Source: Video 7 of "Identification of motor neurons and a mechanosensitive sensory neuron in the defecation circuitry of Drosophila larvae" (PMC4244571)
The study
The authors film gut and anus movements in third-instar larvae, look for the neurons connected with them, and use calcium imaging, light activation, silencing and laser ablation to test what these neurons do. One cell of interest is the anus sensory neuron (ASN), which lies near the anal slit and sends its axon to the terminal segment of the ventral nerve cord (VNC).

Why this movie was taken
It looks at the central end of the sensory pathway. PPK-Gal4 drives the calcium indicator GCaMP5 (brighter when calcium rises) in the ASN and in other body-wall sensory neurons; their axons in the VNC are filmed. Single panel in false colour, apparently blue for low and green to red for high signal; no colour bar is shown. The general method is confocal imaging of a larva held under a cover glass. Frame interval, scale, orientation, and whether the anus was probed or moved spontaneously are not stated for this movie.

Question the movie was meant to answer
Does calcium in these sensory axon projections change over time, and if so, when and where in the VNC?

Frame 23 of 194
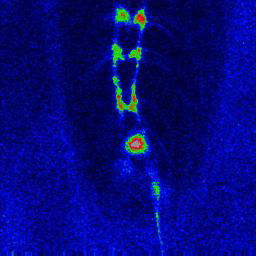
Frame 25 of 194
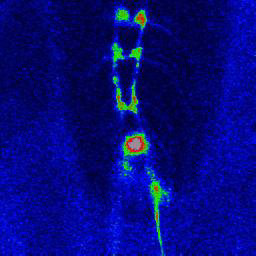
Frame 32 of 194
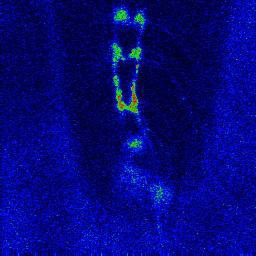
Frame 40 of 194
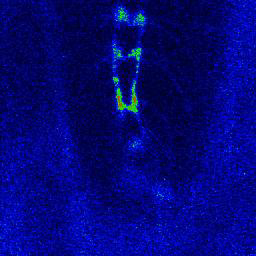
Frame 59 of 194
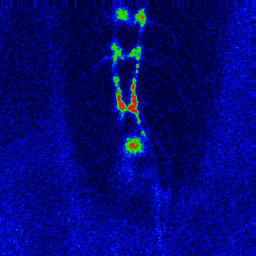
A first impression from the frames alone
The bursts follow a hidden order: strict large-small alternation, with U-led events preceding large bursts. Seen: taken together, onsets (23, 59, 74, 109, 127, 174) look irregular, as my notes said. Sorted by type they do not. Large bursts with the posterior axon start at 23, 74 and 127, about 51 and 53 frames apart. Small bursts with the U start at 59, 109 and 174, about 50 and 65 apart. The types alternate without exception, and each large burst follows a U rise (about frames 10, 57-58 and 108) after a lag that grows from about 13 to 19 frames. After the last U rise at 173, no large burst appears in the 21 frames left. Inference: a slow repeating body programme, such as a contraction or a defecation-related cycle, or a regular probing schedule, may engage the U's segment first and the terminal segment later. This revises my note that the bursts fit occasional stimuli better than a rhythm. Only six events are available, so chance remains possible.

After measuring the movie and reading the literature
Large and small bursts use different nerve routes
In one movie of a fly larva's nerve cord, all three large bursts at the tail end start on the right with a bright incoming right axon, while all three small bursts lean left with almost no right axon; they alternated, but six bursts are too few to show that the order is a rule.

First, what could not be tested. No other movie shows these axons, Video 7 has no time stamps, and neither anus nor body wall is filmed. Whether the order is a rule, and what causes it, stays open.

PPK sensory axons form paired ladders ending in a U, with a midline field behind. The reported sequence is there: large bursts start near frames 23, 74 and 127, small ones near 58, 109 and 174, six of six alternating. Backgrounds are flat and the image is stable. 

The rule is weaker than claimed. The U starts with the small bursts, within a frame, and precedes the three large ones by about 12, 16 and 17 frames. But only three of five clear U peaks are followed by a large burst within 20 frames: one at 29 is not, and the last is cut off by the end of the movie. The first U event lacks a small burst. No large burst occurs in the final 67 frames, breaking the 51-53-frame rhythm. Alternation has p=0.10; random placement interleaves them 18% of the time; lag tests give 0.03-0.05 with windows chosen afterwards. Cross-correlation looks strong but reuses three bursts, and an anterior right arbor leads them too.

Better supported, in one animal, is a difference of route. In their first two frames, three of three large bursts are right-weighted (ratio 1.4-1.6) with the right posterior axon rising; three of three small bursts are left-weighted (0.55-0.81) with little right axon. A matched-brightness test, run because large bursts saturate, cuts both ways. On the rise, two measurable large bursts differ clearly from the small ones. On the decay, large bursts also become left-weighted (0.64-0.80, against 0.48-0.62), although their right axon stays brighter. A left-nerve signal joins large bursts two to three frames late. In small bursts the left nerve clearly exceeds the right in only one of three. The simplest reading is a right input plus a delayed left-weighted one in large bursts, and the latter alone in small bursts. That is inference, as is naming the right input ASN.

Six and five ASN events in Videos 6 and 9 show no small class. The paper reports the right-stronger signal but no time course or small bursts. Its Figure 4H has motor bumps before two of three large bursts, a hint only. The nearest other opened paper, PMC6624193, concerns crawling proprioceptors; searches found nothing closer.

Verdict: alternation seen, rule unproven; two routes likely. Time-stamped recordings of several larvae, with the anus in view, would decide.

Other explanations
1. Chance interleaving of two slow processes. For: p=0.10 for alternation, 18% for random placement, one U peak without a large burst, broken rhythm. Against: three lags of 12-17 frames. About 55%.
2. Squirming or peristalsis under the cover glass drives the U and anterior arbors, with anus opening separate or loosely tied. For: L2, L1 and R1 rise after the U at 10; R1 leads 3 of 3 large bursts by about 3 frames. Against: R1 also rises with small burst 59. About 30%, compatible with 1.
3. Defecation programme with a precursor. For: Fig 4H has an HGN1 bump about 13 s before 2 of 3 large bursts (read by eye). Against: the third has a PDF bump about 23 s before; Fig 4C,D show mainly one burst class; Videos 3 and 5, read roughly, show no alternation. About 15%.
4. Logged probe schedule: a probe was used for Fig 5 supplement 2, but Video 7's legend names none. About 10%; untested.
5. Small bursts are weak ASN discharges. For: decay of large bursts has overlapping ratios. Against: at matched rise, right/left 1.39 and 1.70 in 2 large bursts (the third rises too fast) versus 0.62, 0.72, 0.81 in small; axon-entry signal 16.1 and 8.9 versus 2.3, 2.5, 4.4. About 15%.
6. Drift, focus or bleaching: backgrounds show only slow decline. Under 3%.

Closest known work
Nearest: PMC4244571 (opened), the source: reports this movie's right-stronger terminal signal and regular ASN firing. New here: 3 of 3 small bursts that are left-weighted and start with the U, and the late left component of 3 of 3 large ones. PMC6624193 (opened by search words): proprioceptors fire in sequence during larval crawling; same idea of ordered body-wall input, but other cell classes and no PPK axons at the VNC tip. PMC9120479 (not opened, abstract opening only): worm enteric motor neurons firing with the defecation rhythm; motor side, other animal. Seven searches found nothing closer.

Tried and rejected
First ROIs were misplaced and redone. Strict period: rejected, no large burst in the last 67 frames. U leading small bursts by more than about one frame: rejected. A constant footprint per class: rejected, since large bursts turn left-weighted while decaying. NMF did not separate the classes; one midline component served both. A small-event class in ASN movies 6 and 9: not seen; Video 9's frame-13 peak (prominence 10 versus 126-170) lies on the decaying start. Videos 3 and 5 used rough false-colour ROIs, qualitative only. My earlier wording that the left nerve exceeds the right in small bursts holds clearly in 1 of 3.

